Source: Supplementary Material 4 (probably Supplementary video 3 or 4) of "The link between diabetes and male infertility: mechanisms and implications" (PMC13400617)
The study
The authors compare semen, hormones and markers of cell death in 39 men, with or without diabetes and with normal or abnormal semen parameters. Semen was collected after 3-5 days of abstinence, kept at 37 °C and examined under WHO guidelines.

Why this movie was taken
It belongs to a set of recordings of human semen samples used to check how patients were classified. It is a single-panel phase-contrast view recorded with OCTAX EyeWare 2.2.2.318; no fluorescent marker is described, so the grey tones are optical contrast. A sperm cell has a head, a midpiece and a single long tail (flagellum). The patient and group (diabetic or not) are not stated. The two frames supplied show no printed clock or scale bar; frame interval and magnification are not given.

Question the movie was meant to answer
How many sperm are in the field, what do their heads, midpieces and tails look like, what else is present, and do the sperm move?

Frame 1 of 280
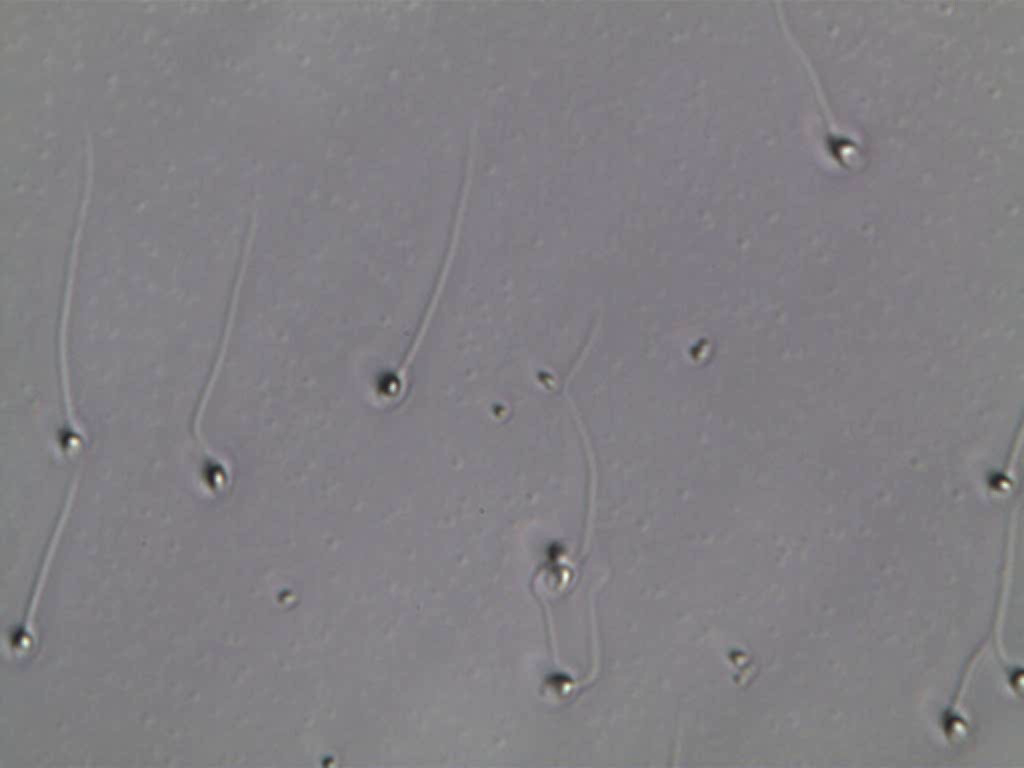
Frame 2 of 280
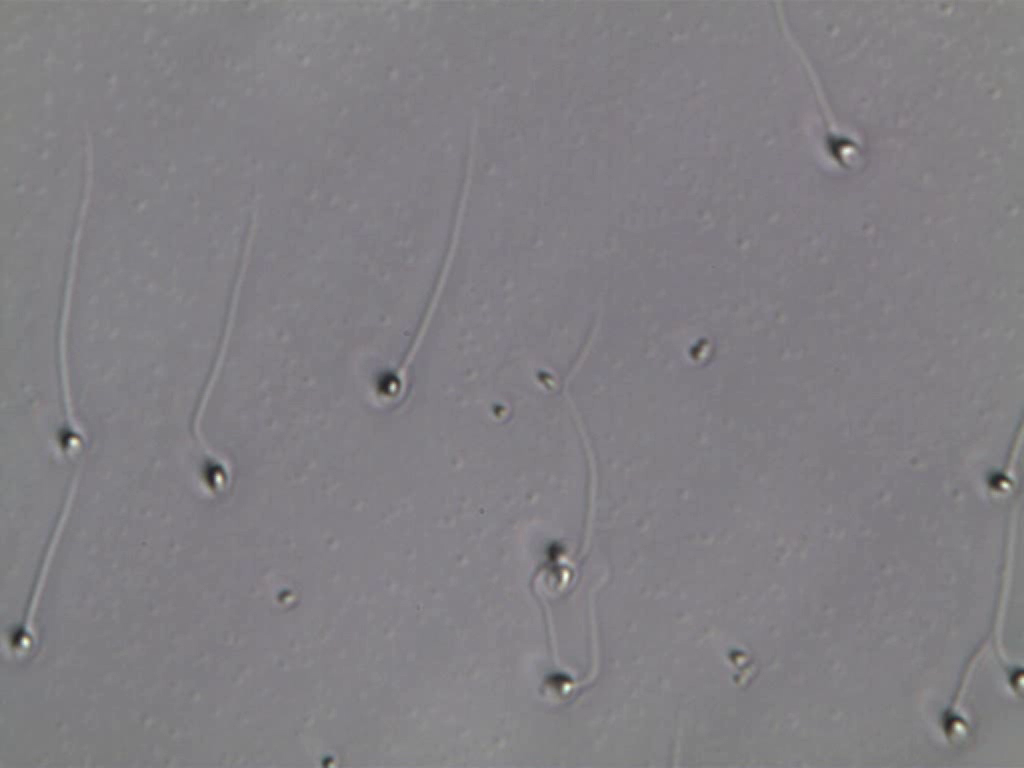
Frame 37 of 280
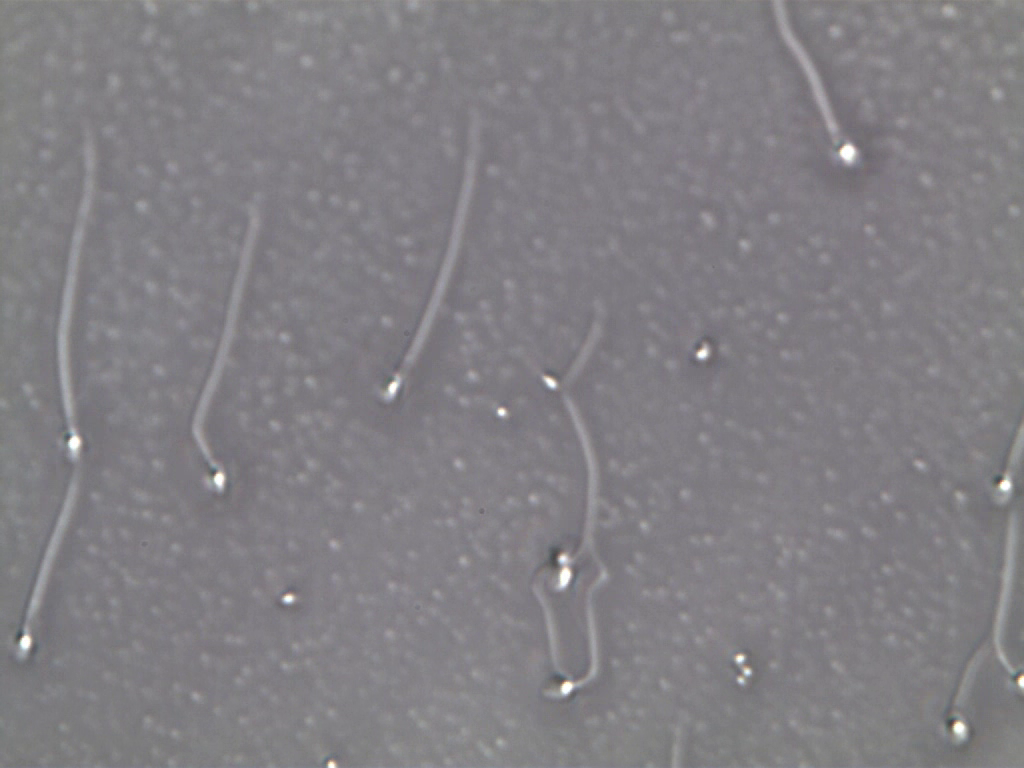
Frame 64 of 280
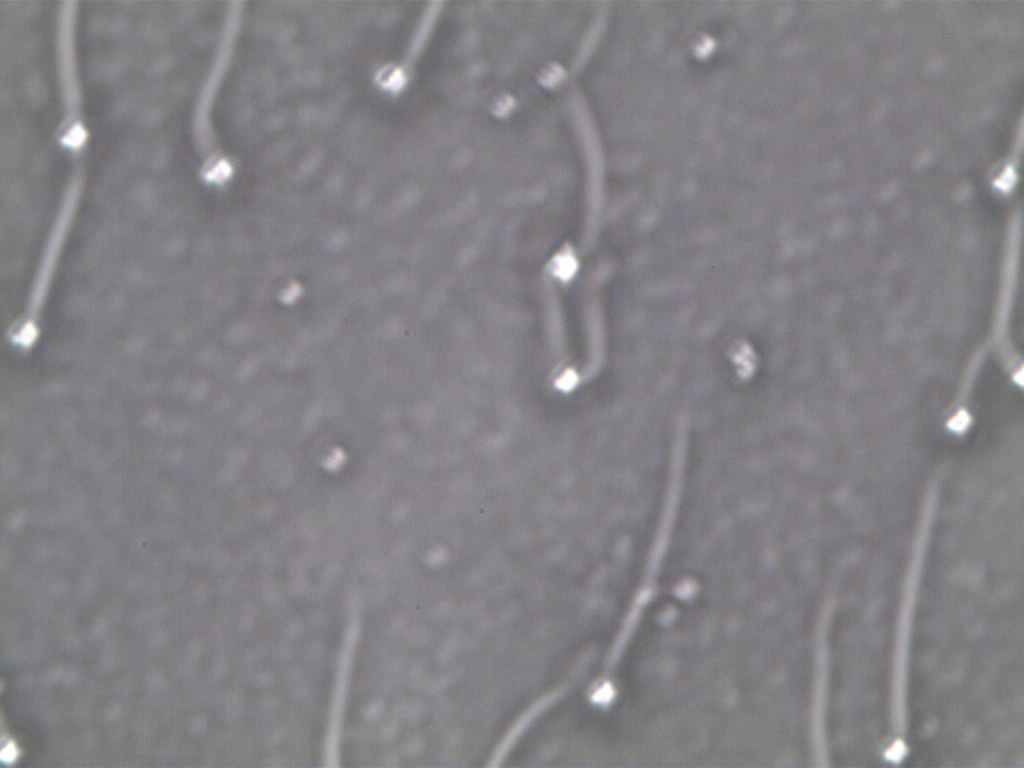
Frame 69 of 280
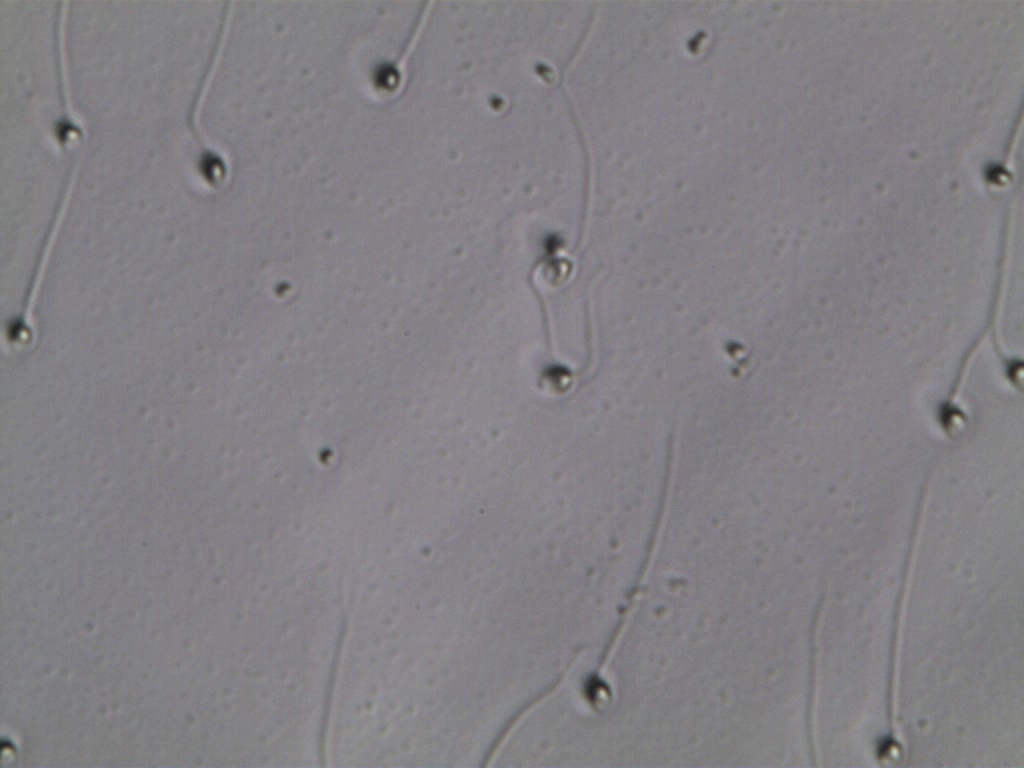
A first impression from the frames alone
The sperm share head-tail polarity, not just a common axis. Seen: in every view with readable tails, the tails leave toward the same broad side of the heads. I found no clearly reversed cell, although the exact angle changes between areas (up-left, vertical, up-right). Known: simple shear or crowding can align rods along an axis, but gives no obvious reason for all heads to face one way. Polarity can arise if heads stick first and tails trail in flow or behind a receding fluid edge, or if live sperm turn upstream (rheotaxis). Inference: the field may preserve an order of events, with heads attached before a directional flow. The rheotaxis alternative would mean the cells were motile shortly before being immobilised.

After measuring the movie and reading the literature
Motionless sperm all trail tails one way
In this semen recording nothing was seen to move and all 28 sperm with traceable tails have the tail on the same broad side of the head, most simply because liquid flow or a drying edge swept the tails when the slide was made, although that cause was not tested.

The deciding tests come first: loading was not filmed, live and killed sperm were not compared, no wider map exists, and head long axis was not measured. The cause is therefore untested. What follows separates what is seen from what is inferred.

Seen. After matching overlapping views, 28 distinct sperm had traceable tails, and 28 of 28 point toward the top of the image (mean 79 deg, range 42-113, polar order 0.957). Of these, 21 lie in one connected area, so they share one history. The angle differs between areas. One looped tail beside a touching pair could not be assigned and may be an exception. The claim covers only these traceable cells in one movie.

Seen. In 14 long-traced cells, angular spread falls from 37 deg behind the head to 15 deg midway and 6 deg near the end (paired-swap p = 0.0004, head end against middle). The whole field is still: 0-1% of features shift, against 45-92% in the other five movies, although frame intervals are unknown.

Inferred. Rising order toward the tip, with turns of 53-68 deg in 5 of 14, suggests held heads whose tails were swept, in a film now dried or set. The paper made air-dried smears but does not say this clip shows one.

Against my reading. Near-head segments also point up in 28 of 28, and 9 of 14 long tails turn by 17 deg or less. Randomly stuck, rigid heads would not give this; the heads pivoted, the necks yielded, or the cells were partly aligned beforehand, as live upstream-turning sperm would be. In MOESM3, where some sperm swim near what looks like a liquid edge, 31 of 41 hand-measured tails lean one way, without a common axis, so live sperm near an edge may also give polarity. MOESM5 gives 58 of 70, the opposite way in the image, which speaks against a fixed camera bias. Neither is a clean negative, and three movies were only viewed.

Source and literature. The passages read and Fig. 2 do not report direction. The nearest paper opened, PMC4804285, shows live human sperm turning upstream in imposed flow. What remains new is the same polarity in 28 still cells, with order rising along the tail. Five searches found no match.

Judgement. Observation confirmed for traceable cells. Passive sweeping of held cells is favoured at about 60%, rheotaxis 15%, edge gathering 10%. The movie alone cannot decide between them. It most likely reflects slide preparation, with little bearing on diabetes or fertility.

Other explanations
1. Rheotaxis, then immobilised, about 15%. For: gives heads one way, and fits the 28 of 28 upward near-head segments and the 9 of 14 straight tails. Against: near-head parts are the most scattered; no movement to show the cells were recently alive.
2. Live sperm collecting head-first at a liquid edge, then drying, about 10%. For: MOESM3, with swimming tracks beside a line that looks like a liquid edge, has 31 of 41 tails biased away from that edge. Against: no edge in the main movie views; which MOESM3 cells were swimming was not separated.
3. Shear or crowding along an axis, about 3%. Against: predicts both senses; 28 of 28 share one, and cells are sparse.
4. Fixed camera, optics or gravity, about 2%. Against: MOESM5 points the other way.
5. Chance in few patches, gelling or another preparation effect, about 10%. For: 21 of 28 cells are one patch.
Repeated counting was real across views but removed by matching.

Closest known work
Nearest opened: PMC4804285 (passages). Human sperm in imposed flow turn upstream as a passive fluid effect, the rear of the tail being pushed more than the front. Same: heads upstream and tails downstream. Differs: live beating sperm under known flow; here motionless cells and no flow seen. What is left as new: only the polarity and the head-to-tip rise in order in 28 (and 14) still cells of one movie.
Abstract openings only, not opened: PMC4031982 (upstream swimming of human and bull sperm against shear), PMC6237856 (rheotaxis in stallion sperm), PMC8159377 (tethered beating mouse sperm).
Five searches returned no paper on common head-tail direction in still sperm films; this is a limited title-and-abstract search. Alignment of a flexible filament downstream of an anchor is established mechanics.

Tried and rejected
Counting each view separately was dropped because views overlap. Near-head pieces against whole distal halves was replaced by equal 28-px segments. No p value is given for polarity over 28 cells, which share a patch; the Rayleigh values in a check assume independence and are not relied on. Speck movement in MOESM5 cannot give a flow direction because the stage pans. My first draft took MOESM3 as lacking the effect and put anchoring at 80%; the 31 of 41 and the 28 of 28 near-head counts do not allow that. Head long axis and MOESM2, 6 and 7 directions were not measured; the 40 calls are spent.

